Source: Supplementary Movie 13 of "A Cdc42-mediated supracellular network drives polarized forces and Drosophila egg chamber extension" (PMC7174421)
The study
The authors examine the actomyosin on the basal side of the follicle cells, the single-layered epithelium around the germline cyst, at about stages 9-10, when the egg chamber elongates. They use genetics, optogenetics and infrared femtosecond laser cutting to probe how forces are organised and what the small GTPase Cdc42 does.

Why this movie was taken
It is a tissue-scale cut made along a segmented line, meant to sever the medial-basal actomyosin stress fibres of several cells in a row while sparing the cell-cell contact zones between them. The view is of the basal surface. Red is most likely MyoII-mCherry (myosin II) and green mCD8GFP, a membrane marker expressed in only some cells, as in the companion movies; these are probably control cells. The white dashes in the first frame mark the cut, presumably along the anterior-posterior axis (horizontal). The printed clock runs from 0 to 74 sec. The scale bar is probably 10 µm, as in the companion tissue-scale movies.

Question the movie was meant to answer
How does the basal myosin network behave after the stress fibres of several neighbouring cells are cut but the contact zones between the cells are not targeted?

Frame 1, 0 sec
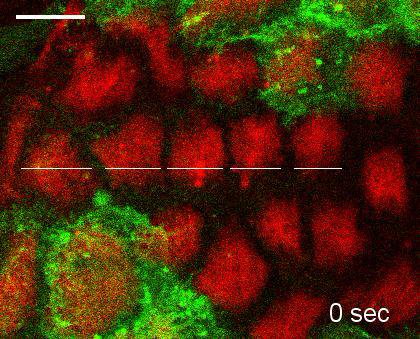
These follicle cells form a one-cell-thick sleeve around the germline cyst, and we are looking at their basal side, which faces the basement membrane. In other work at these stages, each cell builds parallel basal actin bundles, roughly perpendicular to the anterior-posterior axis and anchored to the matrix through integrin adhesions. Myosin II pulls on them in pulses lasting minutes, and this circumferential tension limits widening so that the growing chamber elongates.

Here myosin II fills a broad medial-basal patch in nearly every cell, while the contact zones between patches are almost empty of it. The contractile machinery is therefore loaded within cells, though single fibres are barely resolved. Patch brightness and shape vary between neighbours, as expected if cells sit at different pulse phases, though one frame cannot show that. Two targeted cells have a dense myosin strand reaching past the cut line, perhaps a fibre bundle running to its anchorage. mCD8GFP outlines only scattered cells, so most borders are inferred.

The dashes cross five adjacent patches and skip the gaps between them. No patch is split or displaced yet, so this is the intact, presumably tensed state. The cut asks whether tension is held by each cell's own fibres and adhesions, or also transmitted through the spared contact zones.

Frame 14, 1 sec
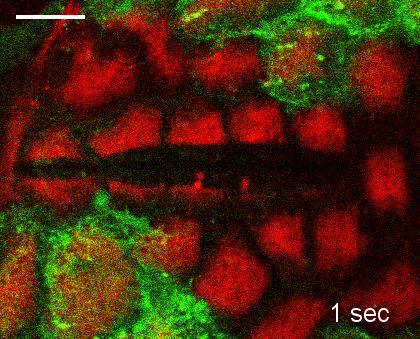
The severed stress fibres have recoiled within about a second, too fast for myosin recruitment or turnover, so the basal network was under tension along its fibres. The myosin in the targeted cells has parted across the cut, leaving a depleted gap of a little under 6 µm in the middle cells but only about 3 µm in the anteroposterior end cell beside the long peripheral strand. The larger fragments have shortened into denser, sharp-edged blocks, consistent with existing myosin being compacted. On the short side only thin remnants remain. The two strand tips there have hardly moved, as expected if they sit on matrix adhesions, though bleaching could account for some of the lost signal.

Tension also appears to have reached beyond the cut cells: uncut neighbours on both sides, including an mCD8GFP-marked cell, have moved away from the cut by roughly 0.5–1.5 µm. The spared contacts probably still couple cells, but without membrane label there, their integrity cannot be judged.

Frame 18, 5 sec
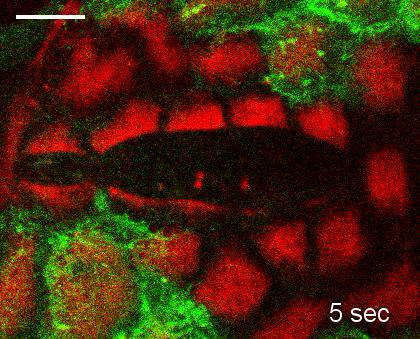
The severed network is still relaxing, but more slowly: most of this opening comes in the first two seconds, as expected of a viscoelastic sheet giving up stored tension against internal and matrix friction. The gap in the middle cells has widened from a little under 6 to about 10 µm, and in the end cell from about 3 to nearly 5 µm. The larger myosin fragments retreat while shortening further, and the remnants on the other side thin against their far borders. Bleaching cannot explain moving edges.

The displacement also reaches uncut cells on both sides, which are carried outward by about a micrometre, whereas the cell beyond the cut's end barely moves, so tension was released mainly along the fibres. The middle fragments line up into one smooth lens, suggesting that they remain coupled. Beside the end cell, the opening stays pinched at a spared contact zone. There a short mCD8GFP-marked protrusion of an uncut neighbour keeps its tip in place while the cell behind retreats, drawing it into a neck.

The bright strand tips stay fixed as the remnants retreat past them. Both were already there before the cut, which favours matrix anchorage over laser-made debris.

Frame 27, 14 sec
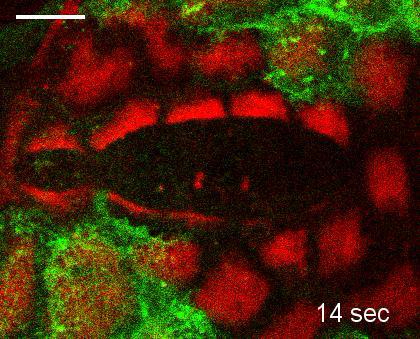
The cut basal network is still giving way, but more slowly. In the middle cells the myosin-free gap grows from about 10 to 13 µm over nine seconds, about a third of the earlier average rate, as residual tension works against friction and cell resistance. In the end cell it reaches about 6 µm.

The larger myosin fragments account for much of this on their side: their cut edges retreat while their far borders shift less, so they shorten into flatter, dense bands. That fits elastic recoil plus contraction by motors already on the fibres; no separate myosin cable appears along the edge. The thin remnants opposite move outward by 1–2 µm with little further shortening, and the uncut cells directly behind them move by up to a micrometre, so this side yields together with its neighbours.

The lens bows most at its middle while its ends, including the pinch at the spared contact beside the end cell, barely open, so restraint is uneven. The middle fragments still retreat together without separating, which suggests lateral coupling. The stranded myosin spots stay put, probably on the matrix.

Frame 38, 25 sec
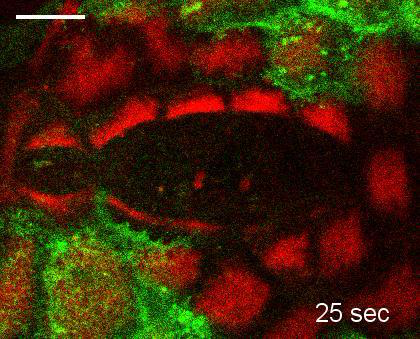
The severed network is now creeping slowly: the middle gap has opened by only another 2 µm in eleven seconds, to about 15 µm, and the end cell's gap by about 1 µm. This is about half the previous rate. Slow creep fits a viscoelastic sheet losing its stored tension, but it would also follow if the remaining links were holding that tension, and opening speed alone cannot separate these.

The balance of movement has also changed. The large myosin fragments now shift outward more as whole blocks, with only slight further shortening, so compaction appears close to its limit. The thin remnants opposite retreat about as far, and the uncut cells directly behind them move nearly a micrometre, so residual tension from surrounding tissue is probably still helping to pull the cut open.

The pinch beside the end cell persists. The mCD8GFP-marked protrusion running to it has stretched into a long neck whose tip has not moved, so that point is probably under load. The cells show no sign of repair yet: no myosin refills the gap or builds a separate cable along its edge. The middle fragments still move together, and the stranded spots remain in place, consistent with matrix attachment.

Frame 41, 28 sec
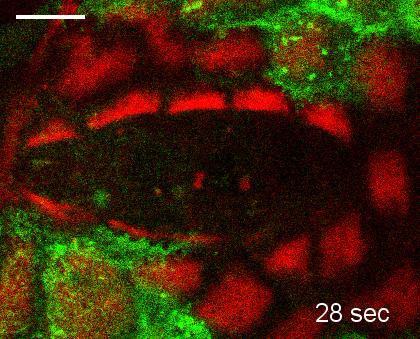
The pinch beside the end cell gives way, releasing tension it had been holding, so the slow creep is interrupted by a fast recoil. By 26 sec the myosin fragments next to it on the larger-fragment side have sprung back about 2 µm, and the stretched mCD8GFP-marked neck has parted. The opposite remnants have only begun to move, then make most of a roughly 2–3 µm retreat by 27 sec. Both sides then slow, and the two openings have become one lens.

The recoil fades with distance: at 26 sec it falls from about 2 µm at the pinch to 0.2 µm one or two cells along the cut, while uncut cells directly behind both sides have shifted by about 1 µm at 28 sec. The released load was thus local along the row but passed across it into neighbours.

The neighbour's membrane retracts but leaves its mCD8GFP-marked tip exactly where it had been since before the cut, so that point is probably stuck to the basement membrane. The failure may have been tearing of the contact, of membrane, or of links to a matrix-held point, perhaps weakened by the laser; the frames cannot separate these. The pinch clearly carried load, but how much passed from cell to cell rather than into the matrix is unknown. The other middle fragments stay aligned.

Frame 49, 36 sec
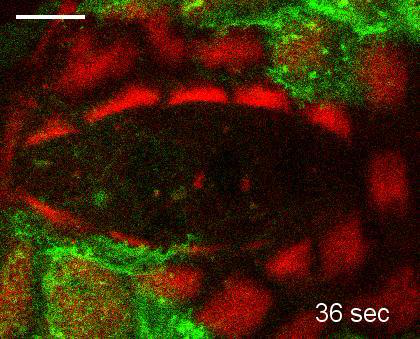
After the pinch failure the network has gone back to creep, without another snap of that size. The middle opening grows from about 18 to 21 µm in eight seconds. That is far slower than the rupture but about twice as fast as just before it, as expected if losing the bridge lowered the resistance while tension remained in the surrounding tissue.

The creep is not perfectly smooth. At about 33–36 sec the cut edge of the middle fragments on the larger side roughly doubles its speed, advancing about 0.7 µm in three seconds, while the uncut cell behind shows no matching jump. A small local slip of these cells' remaining attachments would explain this, but no link is seen breaking.

The larger myosin fragments otherwise move outward mainly as blocks and stay side by side. On the other side the thin remnants retreat about 1.5 µm. The mCD8GFP-marked membrane behind them bunches into a narrower band, so the neighbouring cell's edge is probably being compressed or folded as the opening widens.

The stranded myosin and mCD8GFP spots stay put, again fitting matrix attachment. Myosin neither refills the gap nor forms a cable along its edge, so the cells are still yielding mechanically, with no visible repair.

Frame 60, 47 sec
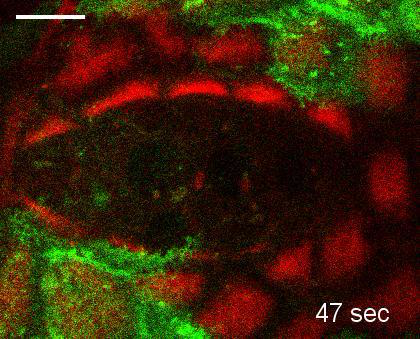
The cut network keeps yielding by slow creep, with no second rupture. The middle opening widens gradually from about 21 to 23 µm in eleven seconds, about half the rate of the previous interval, so the tension freed by the bridge failure is running down but not yet spent. Both sides contribute about a micrometre or a little less. The large myosin fragments move as blocks with little further shortening. The uncut patches directly behind the opposite remnants move about half a micrometre, but one in the next row holds still, so the tissue between is being squeezed. The opening's ends stay almost fixed.

The neighbour's mCD8GFP-marked edge retreats unevenly, leaving a ragged spur whose tip moves only about half as far as the edge, perhaps because membrane there still drags on the matrix. The stranded myosin spots also stay put.

Rounded dark areas inside the faint haze of the opening are easier to see, perhaps follicle-cell nuclei excluding cytoplasmic signal. Myosin dims in uncut cells too, so bleaching probably explains much of the remnants' fading. No myosin cable or refilling indicates repair.

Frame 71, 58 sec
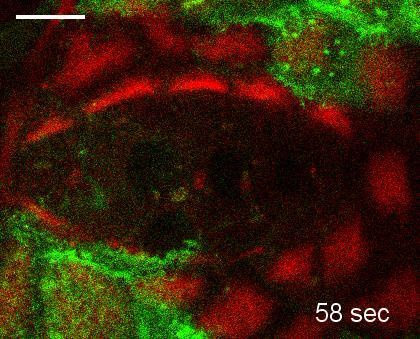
The cut network is close to a new mechanical balance: the middle opening gains less than a micrometre in eleven seconds, reaching nearly 24 µm, against about 2 µm over the previous interval. That decay, without another jump, fits a viscoelastic sheet running out of stored tension, its remaining pull now nearly matched by the compressed tissue around it.

Slightly more of the remaining movement is on the larger-fragment side, where the myosin blocks creep outward by about half a micrometre, side by side with little shortening. The opposite remnants, the uncut patch behind them and the neighbour's mCD8GFP-marked edge shift by 0.3–0.4 µm. The hooked tip of the membrane spur moves with that edge, so firm attachment to the matrix is not shown.

The rounded dark areas inside the opening hold position. One lies on the neighbouring uncut row's side, where the myosin remnants have retreated past it. If these are nuclei, the cell bodies have stayed roughly in place and it is mainly the basal cortex that has pulled away, in an uncut neighbour as well as in cut cells. Still no myosin refills the opening or lines it as a new cable, so repair has not visibly begun.

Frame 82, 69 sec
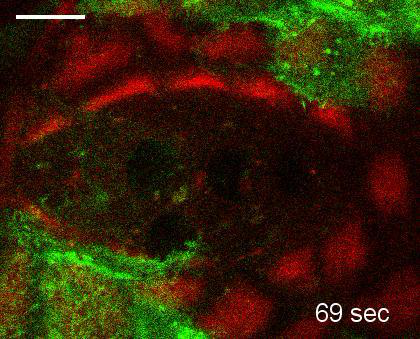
The cut network has nearly stopped but still creeps: the middle opening gains another half micrometre or so in eleven seconds, to about 24 µm, shared by both sides and only slightly slower than over the previous interval. The myosin blocks neither shorten nor separate noticeably, and the neighbour's mCD8GFP-marked edge moves a few tenths of a micrometre with its hooked spur nearly still. Residual pull is therefore almost, but not quite, matched by the compressed tissue and its remaining contacts and matrix attachments.

Myosin dims in cut and uncut cells alike, so bleaching or a slight focus change is likelier than fibre disassembly. The rounded dark areas have sharper outlines and have not moved, strengthening the idea that these are nuclei of cells whose basal cortex was pulled away.

The mCD8GFP-marked cell bordering the larger fragments shows short membrane spikes pointing into the opening, perhaps retraction fibres or the filopodia by which follicle cells reach into each other's basal cortex at these stages (PMC7961075). Myosin still neither refills the opening nor forms a cable, so no closure is under way about a minute after the cut.

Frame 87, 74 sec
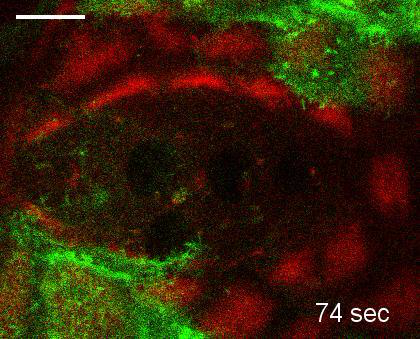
The basal network has nearly settled into a new mechanical balance. Over these five seconds the opening stays at about 24 µm, and neither the myosin blocks nor the opposite remnants move more than one or two tenths of a micrometre. The stranded spots, the hooked membrane spur and the probable nuclei also hold still, and the short mCD8GFP spikes on the bordering cell persist without advancing. Myosin neither refills the opening nor lines it as a new cable, so the cells have not visibly begun repair by 74 seconds, though a slower response could follow.

Taken together, severing the medial-basal fibres released tension across several cells, first as two openings and then as one lens. Uncut neighbours moved while the stranded spots stayed still, so the pull probably passed between cells rather than by dragging the matrix. Sparing the contact zones did not confine the recoil to each cut cell. The pinch that failed shows that one contact zone carried load, but its fixed mCD8GFP-marked point could be a matrix anchor as well as a cell–cell link. Because most contacts lack membrane label, their integrity remains inferred, and this movie alone cannot identify the molecular links.

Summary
Each follicle cell pulls on its basal surface with medial myosin-loaded fibres, probably anchored to matrix and coupled to neighbours. At 0 sec the network is intact. Within about 1 sec of severing, the fibres recoil, too fast for new myosin recruitment, revealing stored tension. The middle gap reaches a little under 6 µm at 1 sec, 10 µm at 5 sec and 13 µm at 14 sec, slowing as expected of a viscoelastic sheet. Large myosin fragments compact into dense bands, and uncut neighbours shift outward. By 25 sec creep is slow, at about 15 µm, but an mCD8GFP-marked neck at the pinch beside the end cell has been stretching. At 26–27 sec the pinch gives way, both sides spring back and the two openings merge. Creep resumes at about twice the earlier rate, with a small local speed-up at 33–36 sec, reaching 21 µm at 36 sec and slowing towards 24 µm by 58–74 sec. Stranded myosin and membrane spots stay put, probably on matrix. No myosin refills the opening or forms a cable along its edge, so no closure is visible by 74 sec.

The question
The network recoils as a multicellular unit even though the contact zones were spared. The movie answers this clearly for the network's behaviour, but only partly for mechanism. The 1 and 5 sec frames show rapid joint recoil and displaced neighbours; by 14 sec the middle fragments line one smooth lens, with the end cell's opening still separate until 26–27 sec. Uncut cells move while the stranded spots do not, so tension probably passes between cells. A review describes one large opening after a supracellular cut, read as coupling between cells, and proposes filopodia ending in E-cadherin junctions as the links (PMC7961075). Whether the other contacts survived is uncertain here, as most lack membrane label. In the companion continuous cut, labelled side membranes stay continuous across the opening, so a myosin-free region need not mean torn cells. That cut opened about twice as far at 1 sec, but it was longer and in another egg chamber, so the contacts' own contribution cannot be read from the difference.

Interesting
1. The pinch failed after about 25 sec of load, leaving fixed an mCD8GFP-marked tip that was there before the cut. This could mean gradual failure of adhesion, membrane or links to a matrix anchor, or delayed laser damage. I am confident about the rupture, unsure of its cause. Repeating the cut with E-cadherin, integrin and membrane labels, at varied laser power, would test this.

2. The larger myosin fragments compacted sharply, then moved mostly as blocks. Elastic recoil, motor contraction or both could explain it. I am confident about the shortening, unsure about the mechanism. Cuts after acute ROCK inhibition, with actin imaged, could separate them, allowing for lower starting tension.

3. Rounded dark areas stayed put, including one on the uncut row's side that the myosin remnants slid past. If they are nuclei, the basal cortex slid away from largely stationary cell bodies. I am moderately sure of their identity. A nuclear marker and whole-membrane label in fast z-stacks would test this, and dye exclusion would check for membrane rupture.

